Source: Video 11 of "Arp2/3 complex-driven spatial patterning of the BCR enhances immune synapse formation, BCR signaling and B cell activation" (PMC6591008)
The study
The authors image mouse B cells contacting live antigen-presenting cells, and test what the Arp2/3 complex, which nucleates branched actin networks, does in actin organisation, B cell receptor (BCR)-antigen clusters and B cell activation.

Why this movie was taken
It is the drug-treated half of a pair; the other movie uses the inactive analogue CK-689. Here A20 D1.3 mouse B-lymphoma cells, whose BCR recognises hen egg lysozyme, were pre-treated for 1 h with 100 µM of the Arp2/3 inhibitor CK-666, then added to COS-7 cells displaying membrane-bound lysozyme. Green: F-Tractin-GFP, which binds F-actin, in the B cell. Red: the lysozyme antigen (mHEL-HaloTag, dye-labelled) on the COS-7 cell. Single merged panel of the contact site, by instant structured illumination microscopy (ISIM), deconvolved; z-stacks every 6.6 s; clock in min:s, 00:00 to 06:36. No scale bar is visible; whether frames are projections or single planes is not stated.

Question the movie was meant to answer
With Arp2/3 inhibited, what actin structures does the B cell form on the antigen-presenting surface, and how do they and the antigen clusters behave over time?

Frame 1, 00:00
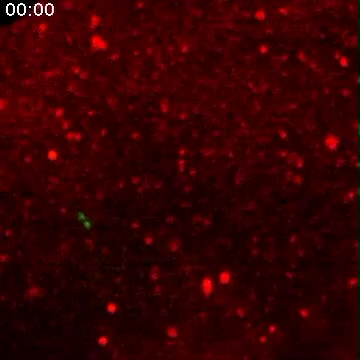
The system is a B cell about to test the surface of another cell for antigen. On the COS-7 cell, membrane-anchored lysozyme can diffuse until the D1.3 BCR on the A20 cell binds it. In untreated B cells, contact normally triggers actin-rich protrusions that probe and spread over the antigen-presenting cell. Arp2/3-nucleated branched actin then builds a peripheral network whose retrograde flow helps carry BCR-antigen microclusters inward, where they merge into a central cluster and support signalling. Formins, which build unbranched filaments, are not blocked by CK-666. The experiment therefore asks what the cell can still build without most Arp2/3 activity, and whether antigen is still gathered.

At 00:00 the synapse has barely begun, if at all. The COS-7 cell fills the field with a dim, uneven lysozyme signal and scattered bright puncta. These show no organisation around a contact, so most are probably pre-existing antigen accumulations, such as surface patches or vesicles, rather than BCR-driven microclusters. The only distinct F-Tractin signal is a small paired spot left of the field's centre, with no lamellipodium or actin ring. It is probably the tip of a first B cell protrusion reaching the imaged depth, though one frame cannot establish that or show antigen binding.

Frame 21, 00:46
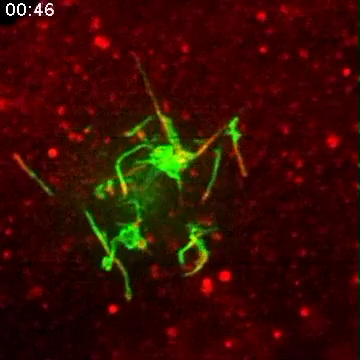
The B cell has landed and is exploring the COS-7 surface with long, thin, filopodium-like protrusions instead of a spreading actin sheet. The first F-Tractin spot became a forked process by 00:06, supporting the earlier reading of a protrusion tip. More processes then touched down separately around the contact, and by 00:39 several met at a dense actin focus beneath the hazy cell body. No continuous lamellipodium or peripheral ring links them, as expected if formins or other Arp2/3-independent factors are building unbranched bundles; residual Arp2/3 activity could contribute to the denser patches.

Antigen now lines many protrusions and often outweighs F-Tractin at their outer ends. BCRs on these processes are probably trapping mobile lysozyme along the contact line, so Arp2/3 inhibition does not prevent capture. Transport is another matter: the long lower-left process has stayed nearly in place since 00:13, and no central antigen cluster has formed, though 46 s is early.

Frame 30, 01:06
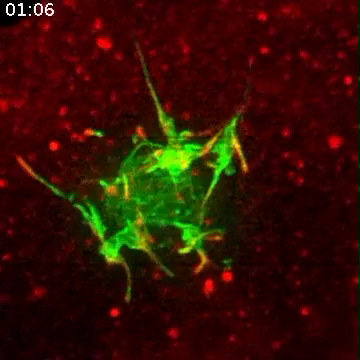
The B cell body is now settling onto the COS-7 surface, so its separate footholds are joining into one contact still anchored by spikes. From 00:52, a faint F-Tractin haze between the actin foci resolves into a mesh of fine filaments, and by 00:59 a thin strand links the two lower foci. This is probably cortical actin coming into contact, built by formins with some residual Arp2/3 activity, though cortex simply descending into the imaged depth would look similar. The left process now almost reaches the cell, suggesting it was attached out of view all along.

Actin thickens at the protrusion bases, notably on the right, while the curled lower-right process thickens at 00:52 and contracts into a compact focus by 00:59. New spikes extend below and, faintly, at upper right, but the gaps between anchors do not fill with a lamellipodium. Antigen still lines the processes, several of which barely move, and no central cluster has formed: capture continues without clear inward transport.

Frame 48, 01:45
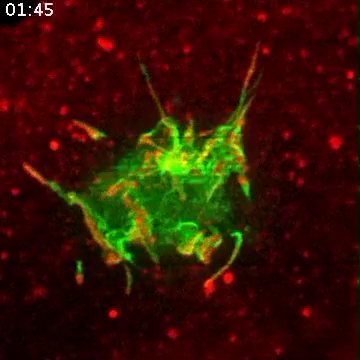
The B cell is loading more antigen onto its existing footholds but not moving it to the middle. Lysozyme thickens into elongated patches along the left edge and beneath the left half of the cell body, and in the compact lower-right foothold. These patches still follow the lines of the protrusions, while the contact centre stays antigen-poor. BCRs are probably still trapping mobile antigen, with too little directed actin flow to carry and merge the clusters.

Actin remodels locally rather than freezing. The right foothold opens from a dense wedge into a mesh that joins the upper focus, and the cortical haze broadens. Residual Arp2/3 activity could contribute to that mesh, but no continuous lamellipodium forms. Probing also continues: the upper-right spikes strengthen and gain antigen, and a curved process at lower right lengthens beside pre-existing antigen puncta. The top-left spike loses about half its F-Tractin along the shaft while its base stays actin-rich, and the lower-middle process shortens. The long left process shifts only slightly inward.

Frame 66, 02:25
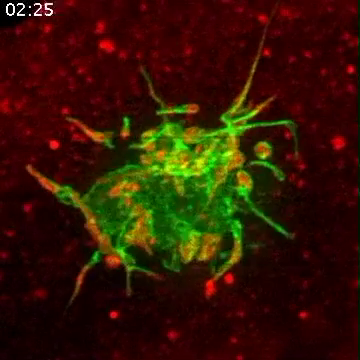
The B cell is still probing outward with bundled, filopodium-like processes, now mostly on its right side, while its captured antigen stays at the footholds. A long process shoots rightward from the upper-right base by 01:58 and its tip bends by 02:12, while others emerge below it. The upper-right spike also lengthens, and the lower-left fragment becomes a longer process reaching the contact edge. Such fast, straight growth fits Arp2/3-independent assembly, probably by formins.

The dense upper actin focus loosens into several rounded antigen patches bordered by F-actin, and a separate ringed patch appears to the right. These may be broadened protrusion ends bearing BCR-bound antigen; the rims alone do not show internalisation. From 02:05 an actin bundle sharpens along the upper-left margin as the haze beyond it clears, suggesting local cortical withdrawal, possibly myosin-driven, rather than spreading. The left and lower patches become more compact but hardly move, so local clustering proceeds without central gathering.

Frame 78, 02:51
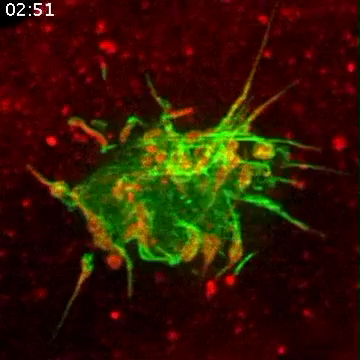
The B cell keeps redirecting its filopodium-like processes rather than building a spreading front. On the right, the bent process gives way to straighter ones reaching farther out by 02:38, while the process below swings toward the horizontal at 02:31, then thickens at its base and lengthens. Pivoting of a flexible bundle, plus probable formin-driven tip growth, would explain this.

Actin is also bundling along the margin. From 02:31 a curved cable consolidates along the lower edge, and a crescent hugs the neighbouring antigen patch; myosin could be tightening these bundles, but they do not form a continuous ring. The upper-left bundle loosens into fine strands, so the withdrawal suggested there earlier was at most brief.

Antigen can outlast actin: the short upper process loses most F-Tractin but keeps its lysozyme, probably held by BCRs. Antigen also gathers in a knot on the left process, yet the main patches stay apart and peripheral.

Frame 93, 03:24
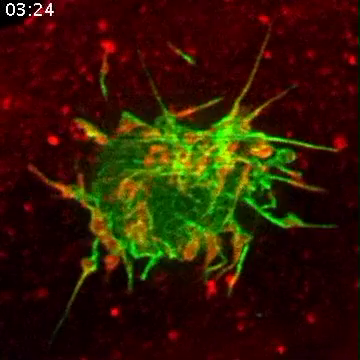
The B cell is reconnecting and re-aiming its existing processes rather than replacing them with a spreading sheet. On the right, the thick process buckles near its tip from 02:58. Its outer segment first hangs sideways, then swings outward by 03:24 about a kink that now carries antigen, perhaps because BCR-antigen bonds pin the bundle there while growth or cortical pulling turns the free end. The process above it reaches a pre-existing antigen punctum.

Two outlying pieces are probably protrusions touching down. One, first visible beyond the upper-left edge at 02:45, meets an antigen punctum at its outer end but lengthens mostly toward the cell; a second appears beyond the upper edge from 03:11 and elongates. The short upper process, which had kept lysozyme but lost F-Tractin, regains an actin-rich outer extension, so antigen-held footholds can apparently be reused. The lower-left process gains an actin link to the cell.

Cortical strands fill in toward the upper-left footholds, while the lower cable breaks up and sprouts a short spike. One right-hand antigen patch stretches into a streak toward the lower foothold, suggesting local pulling. The left-hand patches edge slightly inward, but most patches stay put and no central cluster forms.

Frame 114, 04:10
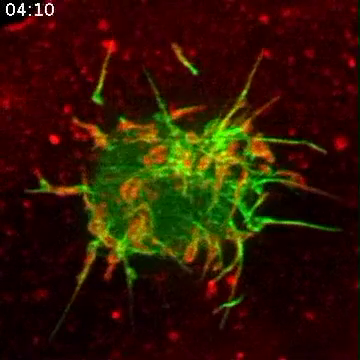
The B cell is now pulling in some processes while extending others, so its probing turns over without becoming a spreading front. The kink on the lower right process slides toward the cell, fastest after 03:51, while the far tip stays out and the outer segment lengthens. This argues against my earlier idea that antigen bonds pinned the kink; myosin-driven pulling or buckling of a flexible bundle, with tip growth, is more likely.

The upper-right spikes shorten, and the process that had met an antigen punctum withdraws and leaves it behind, so contact alone does not ensure capture. The short upper process again loses its outer F-Tractin, making that reuse brief. Meanwhile the left process swings and forks, lower spikes lengthen, and a new fragment appears below by 04:04.

Actin re-forms a cable along the lower margin around 03:37–03:51, then thins. Antigen patches become more compact but remain separate, with no central cluster: local remodelling still does not produce coordinated inward transport.

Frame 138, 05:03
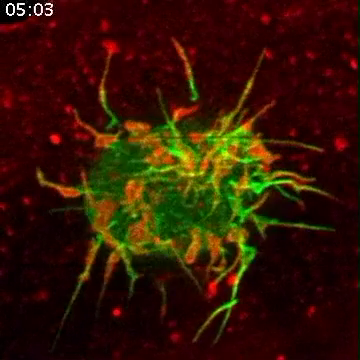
The B cell is settling its outlying processes onto the COS-7 surface from their outer parts back toward the cell body. The upper-left process keeps its tip at an antigen punctum while its near end, already creeping cellward, now advances faster until it almost meets the cell margin. The isolated upper fragment also lengthens mainly cellward, with antigen now dominating its outer part. Inward growth from held tips fits contact zipping along existing protrusions, perhaps through BCR-antigen bonds, better than new assembly at the tip. This strengthens the earlier touchdown reading, though a process merely dropping into the imaged depth would look similar.

Elsewhere, probing continues: the lower-right fragment extends outward into a long branch, and a thin process appears below the cell. On the right, the open actin foothold collapses by about 04:37 and F-Tractin fades along the formerly kinked process, while actin thickens at the lower-right base.

The antigen patches round up or lose their actin borders. Those on the left creep a little toward the centre, but the lower ones mostly do not, so at five minutes there is still local clustering without coordinated central gathering.

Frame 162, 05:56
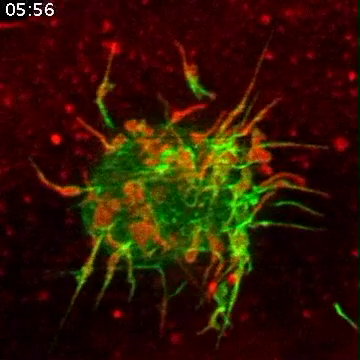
The B cell is consolidating actin along its right margin while its free processes buckle and fold, and most of its antigen stays close to where it was captured. The outer limb of the lower-right branch kinks by 05:16, collapses toward its neighbour by 05:30 and ends as a small loop near that process's tip. Loss of tip attachment or myosin-driven pulling on a flexible bundle would explain this. Above it, F-Tractin thickens from the lower-right base toward the right foothold into a broad, meshy band. Residual Arp2/3 activity may contribute, but it remains local and does not advance as a lamellipodium.

The zipping suggested earlier has stalled: the upper-left process gets almost no closer to the cell and buckles midway, while the upper fragment bends and gathers antigen.

In the lower-left patches, antigen fills in as their actin rims fade, and the patches edge slightly inward, showing weak pulling rather than none. Actin crescents now hug the upper patches, yet no central cluster forms. An F-Tractin process entering at far lower right probably belongs to another B cell.

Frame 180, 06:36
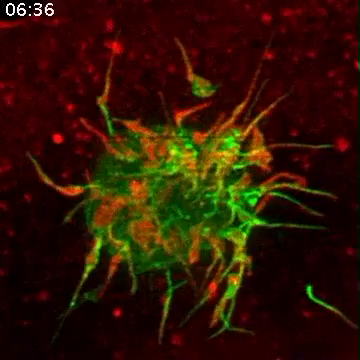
At the end of the movie, the B cell is still probing with bundled processes and has not gathered its antigen. Several right-hand spikes lengthen slightly, a short process appears below the long left one, and actin strengthens along the lower-middle process. The lower-right loop closes up, then its end splays into a fork after about 06:22, so the folded bundle stays dynamic. The broad right-hand actin band narrows and opens into strands but remains denser than at 05:03, so its consolidation is only partly lost. The upper fragment's inner end folds into a small flattened patch, perhaps reflecting residual Arp2/3 activity, but no spreading front follows.

The upper-left process now reaches the cell margin, so its cellward advance had only paused. Nearby rounded antigen patches stretch into streaks as actin around the upper patches breaks up, suggesting local pulling. Since 02:51 the left-hand patches have crept inward by up to about a quarter of their distance to the centre, while the lower ones have not; the centre stays antigen-poor with fine actin strands.

The CK-689 partner cell also lacks one compact cluster at 06:36. However, its actin is denser at the edge than in the middle, its antigen fills much more of the contact centre, and its patches moved inward faster, mainly from 03:24 to 05:03. Weaker, uncoordinated transport, rather than failed capture, is therefore the visible difference between these two cells.

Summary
A B cell searches an antigen-presenting cell with actin-driven protrusions, and its BCRs trap membrane lysozyme along many of the contacts. In untreated B cells, branched-actin flow then helps carry BCR-antigen clusters inward (PMC8318000). Here, with Arp2/3 inhibited, an isolated F-Tractin spot at 00:00 gave way by 00:46 to separate footholds with long, filopodium-like processes. From 00:52 to 01:45 the footholds joined beneath the cell body through a faint cortical mesh, while lysozyme thickened along the processes. Until 04:10 the processes extended, swung, buckled and partly withdrew, probably through formin-driven assembly and myosin pulling; fibres that grow, shrink and curve rapidly are also reported in other CK-666-treated B cells (PMC6917489). From 02:45, outlying processes gained contact toward the cell, fastest from 04:10 to 05:03 for the upper-left one, which reached the margin by 06:36. Antigen gathered into compact patches, some briefly bordered by actin. The left-hand ones crept inward from about 02:51, but the patches stayed scattered. The actin band built on the right margin by 05:56 had partly thinned by the end, and no spreading front followed.

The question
Largely answered for this cell. It forms many long, bundled processes, scattered actin foci and a loose mesh of strands, without a continuous lamellipodium or peripheral ring (01:45, 02:51, 05:03, 06:36). The processes stay dynamic to the end. Antigen is captured along them and grows into patches at the footholds; the left patches move up to about a quarter of the way to the centre, the lower ones do not, and no central cluster forms by 06:36. The CK-689 partner also makes spikes and also lacks one compact cluster at 06:36, so neither feature alone marks the drug. What differs is that the control's actin fills the contact early and becomes densest at its edge, and its antigen spreads through much of the centre, with patches moving inward about twice as far from about 04:00 to the end. In the study's longer movies, CK-666 cells still show scattered antigen at 14–19 min, while some CK-689 cells have merged theirs by 10–12 min. One cell per condition here cannot give the size of the effect, and nothing in the movie reports signalling.

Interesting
1. Contact can grow cellward along an outlying process: the upper-left one did so from 02:45 to 06:36, with a pause after 05:03, and the upper fragment from about 03:18 to 05:16. BCR-antigen bonds may zip an existing protrusion down. Fairly sure of the direction, unsure of the cause, since the process could simply drop into the imaged depth. Test with a B-cell membrane marker, full z-stacks and lower-affinity antigen.

2. Antigen can outlast actin: the short upper process kept lysozyme after losing most F-Tractin (02:51), briefly regained actin (03:24), then lost it again. BCR-bound antigen may hold reusable footholds. Fairly sure of the sequence, less of the mechanism. Test by imaging BCR with antigen and by photobleaching antigen there.

3. Some transport survives: the left patches crept inward while the lower ones stayed. Residual Arp2/3 flow, myosin pulling on formin-built bundles or a slight withdrawal of the left side could do this; formin-built actomyosin arcs do sweep antigen inward in B cells given ICAM-1 (PMC9142150). Sure of the movement, unsure of the cause. Test with myosin or formin inhibition added to CK-666, and stronger Arp2/3 depletion.

4. Actin rims and crescents border antigen patches, then often fade as antigen fills in (02:51–05:56). They could be broadened protrusion ends or attempted internalisation; the latter is less likely because CK-666 markedly reduces antigen uptake elsewhere (PMC6917489). Unsure. Test with clathrin and Arp2/3 markers and a pH-sensitive antigen tag.

